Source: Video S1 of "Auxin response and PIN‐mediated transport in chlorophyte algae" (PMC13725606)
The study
The authors ask how single-celled green algae respond to the plant hormone auxin (indole-3-acetic acid, IAA), whether they move it across their membranes, and what their PIN-like proteins do.

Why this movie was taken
It is the mock control (no IAA) for single-cell time-lapse imaging. A Chlamydomonas reinhardtii cell (the strain listed in the paper is CC-4533) is held in a "Tulip" microfluidic chamber, whose two angled walls narrow to a small gap at the right. It is a single panel: a grey transmitted-light image with red fluorescence overlaid. The paper does not state the red signal for this movie; it is most likely chlorophyll autofluorescence, which the authors image elsewhere in the same device. The printed clock runs from 00:00 to 15:50, read as hours:minutes, which with about 95 frames means about 10 min per frame. The scale bar is unlabelled; it is 10 µm in the matching figure.

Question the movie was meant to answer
Without added auxin, what does a single trapped cell do over time, and does it divide and, if so, when?

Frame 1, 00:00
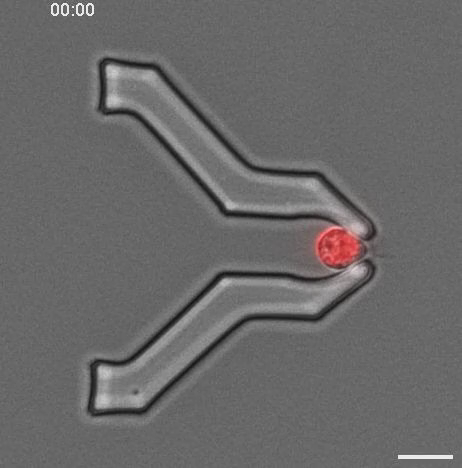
The system is a single *Chlamydomonas reinhardtii* cell, a walled green alga with two cilia at its anterior pole and one large cup-shaped chloroplast that fills most of the body and opens toward that pole. In other work, such cells grow photosynthetically through a long G1 phase, pass a size-dependent commitment point, then divide by multiple fission: they lose their cilia, cleave one or more times in quick succession inside the mother wall, and release 2, 4, 8 or more daughters. This mock run adds no IAA, so it sets the baseline timing of growth and division against which an auxin effect can be judged.

At the start, the cell is one undivided unit, about 8 µm across if the bar is 10 µm, with no cleavage furrow, which fits an interphase cell. The signal, most likely chlorophyll, fills nearly the whole body in a mottled pattern, probably reflecting the lobed chloroplast with the pyrenoid or other organelles as darker patches. The cell tapers into the gap, and its tip lacks the signal. That may be the chloroplast-free anterior end, and faint streaks beyond the gap could be cilia, though wedging by the chamber walls and flow could also produce the taper. Whether it has committed to divide cannot be told yet.

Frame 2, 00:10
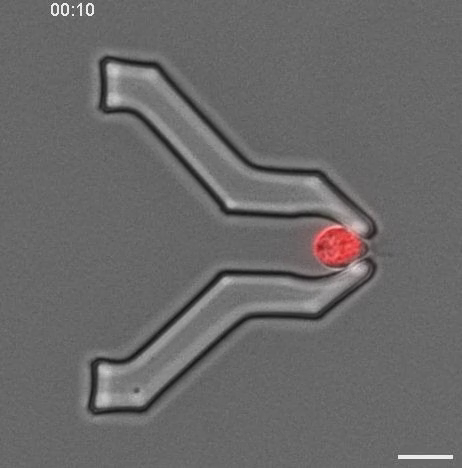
The cell remains a single interphase unit: it has no cleavage furrow, and the chlorophyll signal (the most likely source) is still one continuous mass. Its profile is about half a micrometre longer and a little less round. That is too much to credit to growth, because in other work even fast-growing *Chlamydomonas* widens by only about 1% in ten minutes. The added length lies at the end away from the gap, while the gap-facing edge of the signal hardly moves, so the cell was not pressed deeper into the narrowing. A small turn that shows more of an ovoid body is more likely, with a focus change also possible.

The dark patches within the signal have rearranged, which fits a slight roll or a different plane of the lobed chloroplast better than plastid remodelling. The signal-free tip still points into the gap, with a faint streak beyond it. This persistence fits an anterior pole held there with cilia protruding, but does not prove it, since wedging would hold the same shape.

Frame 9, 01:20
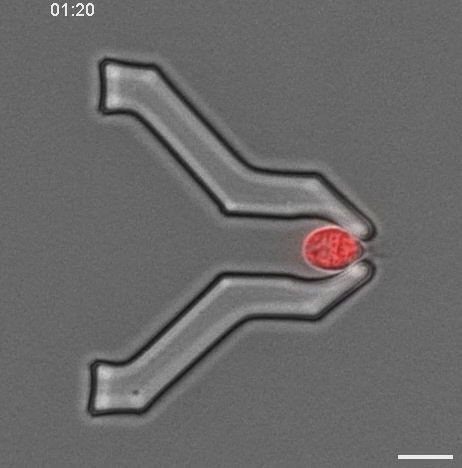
The cell is still a single interphase cell, now rocking and turning in the trap. Its profile shortens to about 9 µm by 00:40, jumps to about 10 µm by 00:50, tilts at 01:10, then lies along the chamber axis again. A gain of over a micrometre in ten minutes is far too fast for growth. It is best explained by an ovoid cell swinging its long axis into view, driven by flow or ciliary beating.

The chlorophyll-bearing body then holds near 10.3 µm, and most of the added length lies on the side away from the gap, so deeper pressing into the gap does not explain it. Width, which turning changes less than length, rises only from about 7.4 to 7.6 µm, leaving room for slow photosynthetic growth but not proving it.

The signal-free tip still faces the gap. The thin streak beyond it keeps its place relative to the walls while the cell tilts at 01:10, and the chlorophyll signal is nearly a fifth stronger in the half toward the gap, where a plastid's thick base would be. Both weaken the case for an anterior pole with cilia there, although the gap itself could hold a protruding cilium in place. A bright band across the chloroplast is probably a lobe edge; no furrow cuts the cell outline.

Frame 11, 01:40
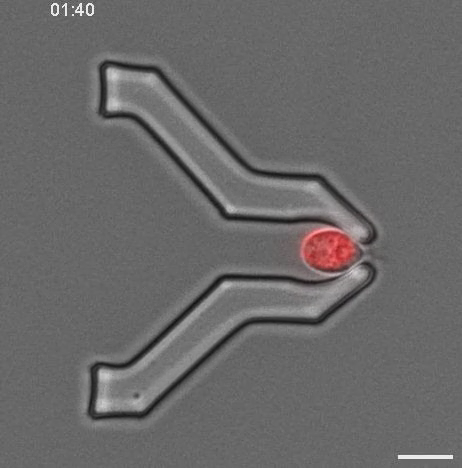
The cell is still in interphase, holding steady with its long axis along the chamber. Its chlorophyll-bearing body stays close to 10 µm long and keeps its ovoid outline, with no furrow. Any growth over these 20 minutes is too small to separate from slight rocking, and the whole body has eased back from the gap by at most about half a micrometre.

The chloroplast's internal pattern has changed again: the bright transverse band has faded, and rounded dim patches now show toward both ends. Losing the band without any change in outline supports a lobe edge passing out of focus rather than an early division plane. Either patch could be the pyrenoid, which lies at the base of the cup in this species, or the nucleus or a gap between lobes. The signal remains nearly a fifth stronger in the half toward the gap, as expected if the thick base of the cup lies there, so the patch near the gap is a good pyrenoid candidate.

The signal-free tip and the faint streaks beyond it persist, but which pole faces the gap is unsettled: the tip suggests an anterior end, and the plastid's brightness suggests a posterior one.

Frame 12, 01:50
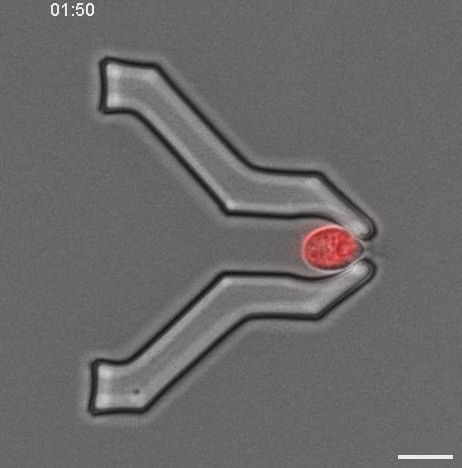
The cell remains in interphase, with no sign of division or measurable growth over these ten minutes. Its chlorophyll-bearing body is still about 10 µm long and one smooth ovoid, and it has barely moved relative to the walls, since cell and chamber shifted together.

Only the chloroplast's internal pattern changed: the two rounded dim patches have become less distinct, leaving a finer mottle that is stronger in the half toward the gap. The pyrenoid and nucleus would not normally vanish in interphase, so the cell has probably rolled about its long axis or a slightly different depth of the lobed plastid is in focus. Matching those patches to particular organelles is therefore insecure.

The signal-free tip persists, and the streak beyond the gap is fainter than at the start. If the streak is a cilium, the cell has not yet resorbed it, as *Chlamydomonas* is known to do before dividing (PMC3273483), but something caught in the flow through the gap would look the same.

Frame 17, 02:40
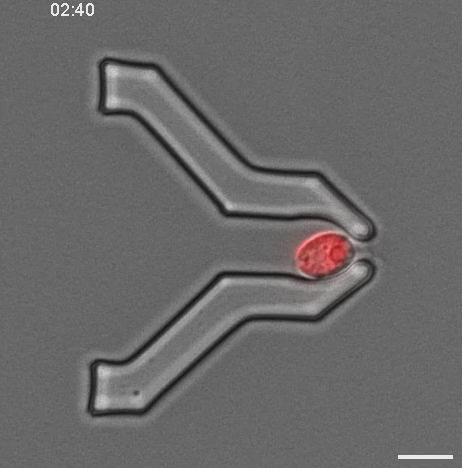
The cell is still in interphase but has loosened its seat in the trap. It backs away from the gap by about 1 µm, rocks, and by 02:40 lies obliquely, with its rear against one wall. Its body remains about 10 µm long with no furrow, so this is movement rather than measurable growth or division. Weak or fluctuating flow, ciliary beating or both could drive it.

A rounded, ring-edged structure about 2.5 µm across emerges near the gap-facing end from about 02:00 and sharpens by 02:40, probably because rolling brings it into focus. Its size and crisp border suit a pyrenoid with its starch sheath, though a nucleus framed by chloroplast lobes is also possible.

A pyrenoid here would put the chloroplast base, and so the posterior pole, toward the gap, in line with the stronger chlorophyll signal in that half. The tapered, signal-free tip becomes blunter as the cell backs out, so wedging probably helped to shape it. The thin streak beyond the gap fades almost to background over the same interval. It may have been tied to the cell or to the narrow flow path the cell was blocking, and with the posterior pole there a cilium is hard to accommodate.

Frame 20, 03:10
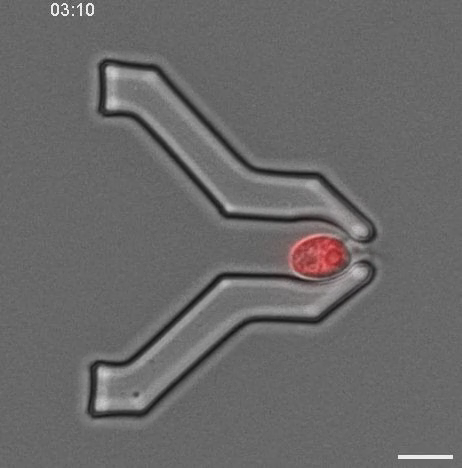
The cell is still an undivided interphase cell shifting in a loose seat. It moves from one wall to the other by 02:50, reverses its tilt by 03:00, and by 03:10 lies nearly along the chamber axis, a little under 1 µm farther from the gap. These reversals fit flow or ciliary beating, and the body, about 10.5 µm long, shows no growth separable from the turning.

The ring-edged structure keeps its size and stays near the gap-facing end as the cell tilts, so it is probably a real organelle rather than a passing focal pattern. The half of the body toward the gap keeps a chlorophyll signal more than a fifth stronger than the patchier other half, through every tilt. Together these favour a pyrenoid in the thick base of the cup, with the posterior pole facing the gap, though a nucleus is not excluded. Faint dark material in the gap persists, but would then be hard to explain as cilia. The outline stays smooth, so the mid-body change in signal is not a furrow.

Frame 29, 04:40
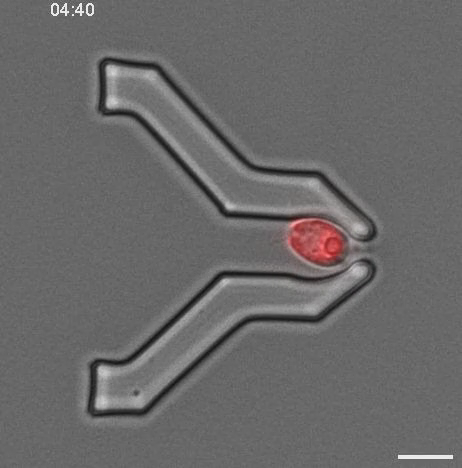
The cell is still one undivided interphase cell, and it is moving more freely. It stays near the chamber axis until 04:00, swings almost crosswise by 04:10, then turns back by 04:20 and settles obliquely against one wall. At 03:40 its chlorophyll signal sits offset from its transmitted-light outline, so it probably also moves in the brief gap between the two exposures, much faster than the frame interval. Ciliary beating, flow or both could drive this.

The ring-edged structure, now crisp and nearer 3 µm across, travels with the same pole through the swing, so it is anchored there, which strengthens the reading of a basal pyrenoid. The anterior would then face the open chamber, where beating cilia might pull against the flow. The faint dark marks stay in the gap while the pole swings aside, so they are probably not part of the cell.

The body is about 11 µm long, with no growth separable from turning. The flattened side at 04:10 disappears, so it was not cleavage.

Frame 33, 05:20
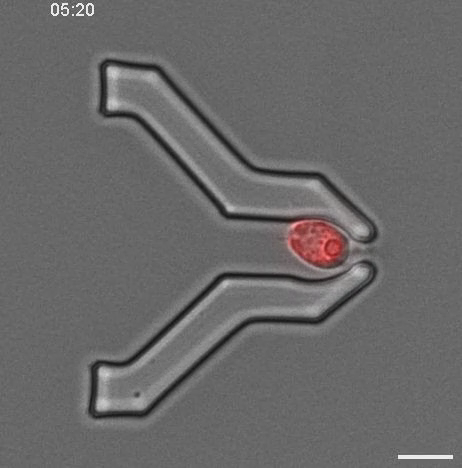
The cell is still one undivided interphase cell, but it has stopped swinging. Through all 40 minutes it holds the same oblique pose against one wall, with the ring-edged structure, probably the pyrenoid, fixed near the gap-facing pole. Steadier flow, or a snugger seat for this roughly 11 µm body, could explain the calm. Reduced ciliary beating is another possibility. *Chlamydomonas* resorbs its cilia before dividing, but no cilia are resolved here, so stillness alone does not show that division is near.

The steady pose makes size easier to compare than before. The chlorophyll-bearing body widens by about 3%, from 8.1 to 8.4 µm, while its length stays at 11.1 µm. That exceeds the frame-to-frame scatter, so the cell is probably growing, although a slow roll of a body that is not quite round in cross-section could add to it.

Small dark spots become clearer in the half of the cell away from the gap, especially from 05:10. They could be vacuoles, starch grains or gaps between chloroplast lobes, sharpened by a slight roll or focus change. They form no continuous line across the cell, and there is no furrow.

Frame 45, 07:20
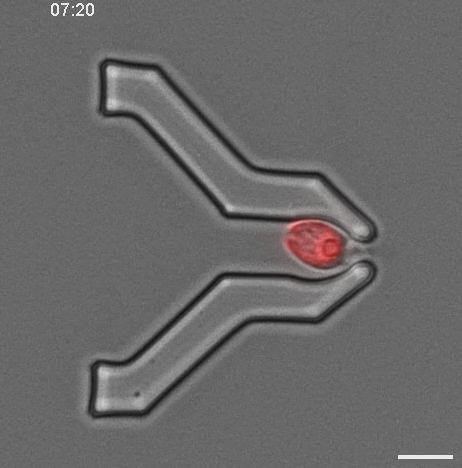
The cell remains one undivided interphase cell, seated obliquely against one wall and growing slowly. It keeps this pose through the whole two hours, shifting by no more than about 0.2 µm. Its length stays near 11.2 µm, and its projected area rises by about 3%, more than the frame-to-frame scatter. In other work, well-lit cultures enlarge six- to eightfold over a 12-hour day (PMC3273483), which would widen a cell by roughly a tenth in two hours. Growth here is therefore slow, unless more of it is hidden in the depth of the cell.

The ring-edged structure stays single, close to 3 µm across and at the same pole. If it is the pyrenoid, this fits a plastid that has not begun to divide, because in other work the pyrenoid dissolves before each chloroplast division (PMC13086578).

The dark spots blur into streaks at 07:10 and 07:20. Outline and ring hold their places, so a small focus change or slight roll explains this better than movement of the cell, and the streaks form no furrow.

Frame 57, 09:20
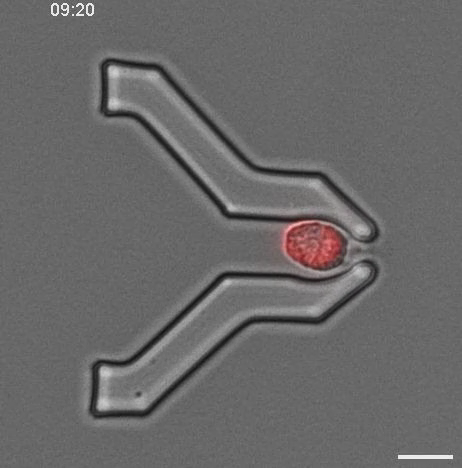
The cell's contents change orientation, probably a turn that prepares it for division. From 08:10 to 08:50 the chlorophyll signal fades by about a third in the half facing the open chamber and that end blurs, while the ring-edged structure, probably the pyrenoid, stays sharp near the gap. Then, between 08:50 and 09:00, the pattern switches at once: the ring is gone, chlorophyll returns to the chamber-facing end, that end becomes blunter, and granular texture fills the body. A chlorophyll-poor zone now lies off-centre, toward the nearer wall. The new layout then barely changes up to 09:20.

If that zone is the open mouth of the cup, it has moved from the chamber-facing pole to the cell's flank, while the body still lies nearly along the same axis. A roll about the long axis would have left the ring at its pole. In other work the protoplast turns by 90 degrees inside its wall after losing its cilia and before the first cleavage (PMC3273483), which would fit. A tumble of the whole cell is possible, and the pyrenoid itself may have dissolved, as it can within 5–10 minutes before chloroplast division (PMC13086578).

The signal-poor rim facing the gap lasts through all three frames, so the plastid's new position, partly out of focus, explains it better than movement between exposures. No furrow crosses the cell, so division has not visibly begun.

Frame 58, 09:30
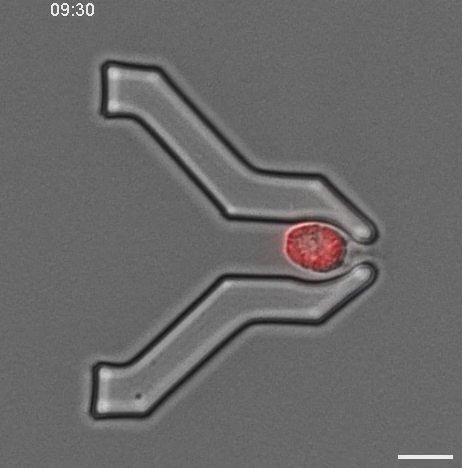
The cell is still one undivided unit, and it keeps the internal layout it took at 09:00. It holds its blunter shape, about 11.5 µm long, and its place against the wall, with no measurable growth.

A chlorophyll-poor region about 5 by 4 µm lies a little over 1 µm off-centre, toward the nearer wall, with strong signal all round it, especially toward the gap. A paler, granular patch in transmitted light, now clearer, falls within it. This suggests nucleus and cytoplasm seen through the mouth of the cup, which would then face sideways and partly toward the viewer instead of toward the open chamber. Loosening of the chloroplast before division could look similar.

The crisp ring near the gap has not returned, so the change since 09:00 was not a one-frame wobble. A faint mark sits at the margin beside the pale patch, but no furrow crosses the cell. Whether it has begun to divide cannot yet be told.

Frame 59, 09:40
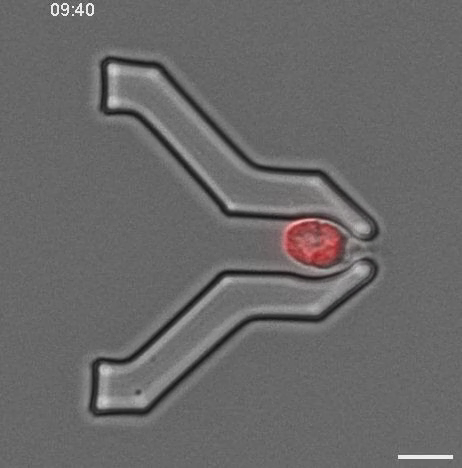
The cell may be starting to cleave, although it is not yet split. A shallow notch now indents its margin on the side against the wall, with a short dark line running inward beside the paler mid-cell patch, and a fainter dent lies roughly opposite. A weak dark mark was already near the first site at 09:30, so this looks more like progression than a sudden turn, and the cell keeps its length of about 11.5 µm and its place between the walls.

The notch lies on the flank nearest the chlorophyll-poor zone. In other work, the first *Chlamydomonas* furrow begins by cutting in from one side after the protoplast has turned within its wall (PMC3273483), so the stronger notch on one flank would fit. The layout of the chlorophyll signal is almost unchanged. The texture looks smoother and broader, but this frame is also softer inside the cell, so focus may account for it and it is no evidence of plastid division.

This tilts the balance toward pre-division reorganisation since 09:00. A notch that deepens across the body would confirm it; one that fades would favour turning.

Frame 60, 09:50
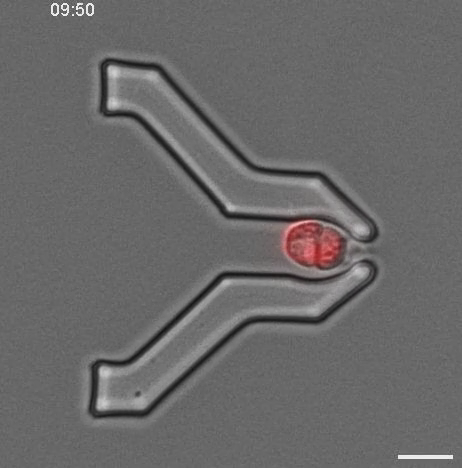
The cell is now cleaving in two, about 9 h 50 min into the mock run. The notch at 09:40 has deepened into a partition between clefts on opposite margins, giving two lobes, the one facing the gap somewhat smaller. Overall length is still about 11.5 µm, so the existing cell is being partitioned rather than enlarging. This settles the earlier doubt in favour of pre-division reorganisation. Whether the lobes are fully separated cannot be seen.

In other work, *Chlamydomonas* cleaves with a microtubule-based phycoplast and actin, without the myosin II typical of animal cytokinesis, and a furrow can cross in minutes. Chlorophyll signal lies in both lobes, so each is receiving plastid; the strong signal along part of the partition may be overlapping chloroplast edges.

The plane lies across the long axis of the trapped body, although first cleavage normally runs lengthwise from the anterior. In other work the protoplast turns 90 degrees within its wall before the first furrow (PMC3273483). A cut that starts beside the flank-facing chlorophyll-poor zone and crosses the body is what such a turn would produce, so the change at 09:00 was probably that turn.

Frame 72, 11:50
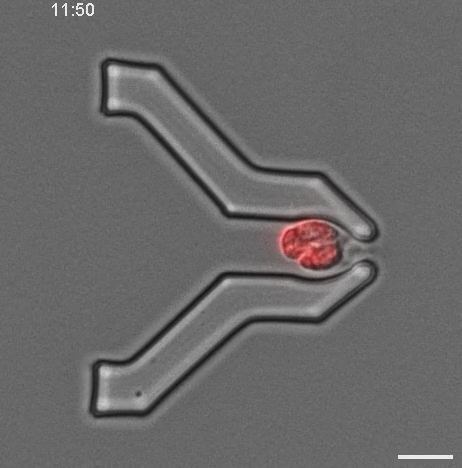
The cell has probably gone beyond a single cleavage into a second round, the multiple fission expected of *Chlamydomonas*, without added auxin. The first partition loses contrast at 10:10, though its marginal notch remains, so it more likely tilted out of view than reversed. At 10:30 a new notch appears at the end facing the open chamber, and by 10:40, about 50 minutes after the first split, boundaries meet in a Y that divides the body into three visible sectors. The new boundary cuts the lobe facing the open chamber. In other work successive cleavages follow about 30 to 45 minutes apart (PMC9448001, PMC13086578), so this timing fits. The gap-facing lobe shows no cut in this view, but its plane could lie flat to the image, so four cells are not proven.

The whole cluster then turns in the trap. The notch of the first partition and the newer notch both shift round the margin in the same sense, by some 30 degrees, before 11:20, and the boundaries become oblique. The deep cleft seen at 11:30, on the side facing the open chamber and the far wall, is therefore the first partition's notch carried round and deepened, not a fresh cleavage.

Each visible lobe carries chlorophyll signal, so each has inherited plastid. The cluster stays about 11.5 µm long, with no measurable rise in area, and remains together, probably inside the mother wall. No daughter has been released.

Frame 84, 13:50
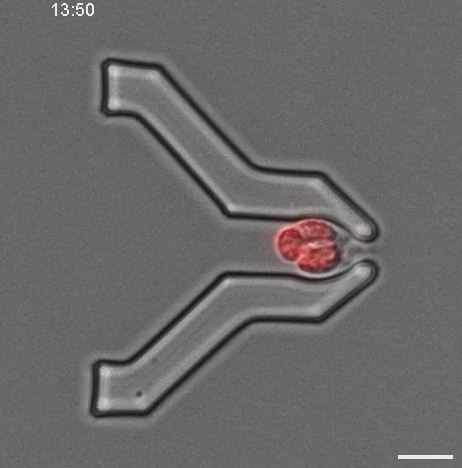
The daughters are now separating and rounding up as individual cells, still held as one cluster. Three chlorophyll-bearing lobes, one facing the open chamber and one along each wall, grow more distinct. The two marginal clefts bounding the open-chamber lobe deepen gradually, the second becoming clear by about 12:30, while the boundary between the other two sharpens. This arrangement barely turns over two hours, which supports real partitions over shifting overlap. A fourth daughter could still be hidden, and no new cleavage plane is evident.

The cluster's projected area grows steadily by about a tenth, to roughly 12.4 µm long and 9.8 µm wide, mostly as the lobes bulge outward. Rounding, early daughter growth or loosening of the mother wall could each explain this.

In other work, daughters regrow cilia inside the mother wall and release from them the hatching enzyme sporangin, which breaks that wall (PMC5607191). The slow separation fits that stage, but wall, cilia and enzyme are not resolved here. Four hours after the first clear split, no daughter has left.

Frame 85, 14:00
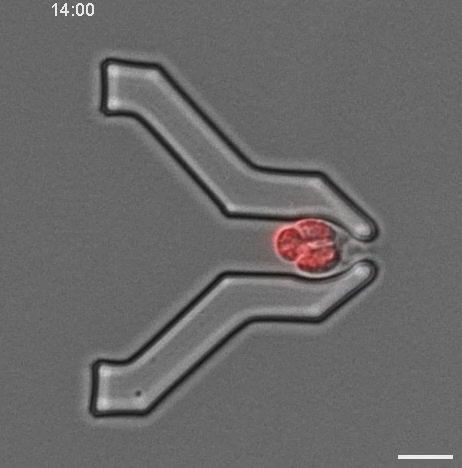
The daughters did not visibly change over these ten minutes. They remain one unhatched cluster of three visible chlorophyll-bearing lobes, with the same clefts and no new partition. The lobe facing the open chamber sits perhaps a fraction of a micrometre farther out, which is too little to separate from frame-to-frame jitter, so neither growth nor further separation can be claimed.

A pale, chlorophyll-poor stripe still lies between the two daughters along the walls and opens toward the gap. Its persistence fits a real boundary between separate cells, although refraction at their touching surfaces could add to its brightness.

The stillness suggests that something still holds the daughters together, probably the undigested mother wall, though simple adhesion or confinement by the trap would look the same. In other work, daughters with new cilia may jostle inside the wall before hatching. None is seen here, but motion faster than the frame interval could be missed.

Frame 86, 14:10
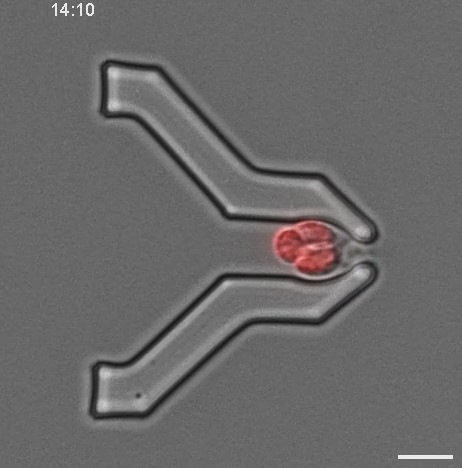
The daughters stay together as one unhatched cluster, with no visible growth, new cleavage or release in these ten minutes. The three visible chlorophyll-bearing lobes keep their sizes, clefts and neighbours. Cluster and chamber walls shift together by a fraction of a micrometre, so that displacement is stage drift and not daughters moving in the trap.

The pale stripe between the two wall-side daughters holds its place. The slightly smoother chlorophyll signal in one of them is within frame-to-frame focus variation, so it is no evidence of plastid remodelling.

Faint, chlorophyll-free material still spans the space between the cluster and the gap. It could include slack mother wall or shed extracellular matrix, but similar streaks were there before division, so trapped debris or chamber optics are as likely, and it does not show that hatching has begun. If the daughters are completing their own walls and cilia, as expected at this stage from other work, that is not resolved here.

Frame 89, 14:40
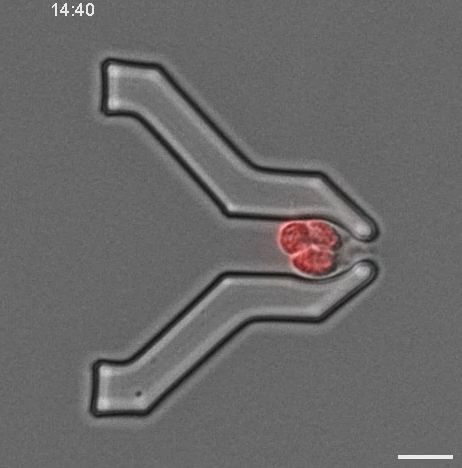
The daughters have turned together in the trap, but remain one unhatched cluster. They hold still until 14:30; by 14:40 the daughter that faced the open chamber has moved about 1 µm toward one wall, its neighbour there has moved toward the gap, and the third has stayed near the other wall. Both marginal clefts shift round the cluster in the same sense, by about 15–25 degrees, so it rotated largely as a unit, as cells held by a common wall would. Some sliding of daughters inside a loosening mother wall could have added to this. Flow, stage jolts or beating of new cilia could drive it, and none can be singled out.

Three chlorophyll-bearing lobes now meet at a sharp Y, which strengthens the case for real partitions; the turn alone can explain the new view, so no fresh cleavage is shown. The long pale stripe between the daughters along the walls gives way to a short bright patch at the centre of the Y and a fainter line toward the gap. The boundary between them therefore persists, and how bright it looks depends on the view, as expected of refraction at touching surfaces. Cluster length stays near 12 µm, giving no evidence of growth. A fourth daughter may still be hidden in depth.

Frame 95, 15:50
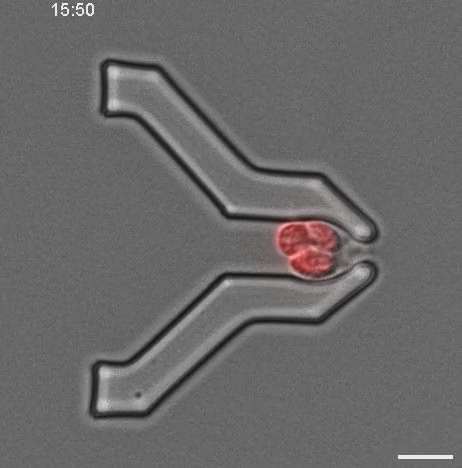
The daughters end the run as one unhatched cluster, six hours after the first clear split. For over an hour the three visible chlorophyll-bearing lobes have kept the pose they took at 14:40, meeting at the same Y. Length stays near 12.3 µm, while the cluster broadens slightly, raising its projected area by about 4%. Continued rounding, slow daughter growth or slackening of the mother wall would each fit; no new partition or release appears. The earlier shift was therefore a single resettling, not the start of dispersal. An undigested mother wall is still the likeliest tether, though trap confinement or adhesion could also hold them.

At 15:50 the daughter nearest one wall shows a small pale rounded patch within its chlorophyll signal. It could be a pyrenoid, inherited or newly formed, but focus could produce it in a single frame.

A chlorophyll-like smear outside the chamber at 15:20 is probably another alga passing by, not an escaped daughter, since all three lobes remain.

Without added auxin, then, this cell divided at about 9 h 50 min, probably cleaved again within about 50 minutes, and had not hatched by 15:50. One cell cannot define the normal timing.

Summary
A *Chlamydomonas* cell normally grows by photosynthesis in G1, commits to division at sufficient size, then cleaves one or more times inside its mother wall before daughters hatch. This trapped cell stayed undivided for over nine hours and grew slowly. Its profile jumped from about 9 to 10 µm long at 00:50 by turning, but its width, which turning affects less, rose steadily from about 7.4 to 8.6 µm by 09:00. From about 02:00 a ring-edged structure, probably the pyrenoid, lay near the gap-facing pole, in the half with the stronger chlorophyll signal. From 08:10 the signal faded at the opposite end; between 08:50 and 09:00 the ring vanished and a chlorophyll-poor zone appeared on the flank, probably because the protoplast turned. A marginal notch appeared beside that zone at 09:40 and a partition by 09:50. By 10:40 boundaries formed a Y, so one daughter had probably cleaved again. Each visible lobe inherited chlorophyll-bearing plastid. The cluster turned as its clefts deepened, the lobes rounded, and it turned again at 14:40. Three visible daughters, perhaps with a fourth hidden, remained together at 15:50, probably inside the mother wall.

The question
Partly answered. Without added auxin, this cell does divide: it is undivided at 09:20, shows a possible notch at 09:40 and is clearly partitioned at 09:50. The three-sector pattern at 10:40, and the same three lobes at 11:50 and 15:50, indicate a probable second round within about 50 minutes. Before that, the cell turned in the trap, settled and grew slowly. The exact daughter number is unresolved in one focal plane, and hatching lies beyond the movie. The cell's starting cycle stage is unknown, so 09:50 is a time from the start of imaging, not a cycle length. In the companion auxin movie one cell was partitioned by about 08:10 and its cluster had left the trap by 14:30, but one cell in each condition cannot show what auxin changes.

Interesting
1. The chlorophyll-poor zone moved from the chamber-facing pole to the flank, and the ring was lost, 40 minutes before the first notch, which then formed beside that zone. This fits the known 90-degree turn of the protoplast before cleavage (PMC3273483). Confidence is moderate, because a tumble of the whole cell, or early dissolving of the pyrenoid, could contribute. Fluorescently tagged Rubisco with z-stacks, plus a wall stain, would separate these.

2. The cell probably cleaved twice although its projected outline suggests only about a 1.5-fold rise in volume from 01:20 to 09:20. It may have grown before loading, or passed commitment early. Confidence is low to moderate, since unseen depth affects volume. Three-dimensional volume from birth, with a nuclear marker to count daughters, would test this.

3. The daughters stayed together for six hours after first cleavage, while their cluster's projected area slowly rose. Slow wall digestion, confinement or adhesion could hold them, or flow might wash away sporangin. The auxin-treated cluster also stayed for about six hours, so the device or strain may set this delay. That they stayed together is certain; the cause is not. Wall staining, added hatching enzyme, a cilia marker, and comparing flow with no flow and trapped with free cells would help.

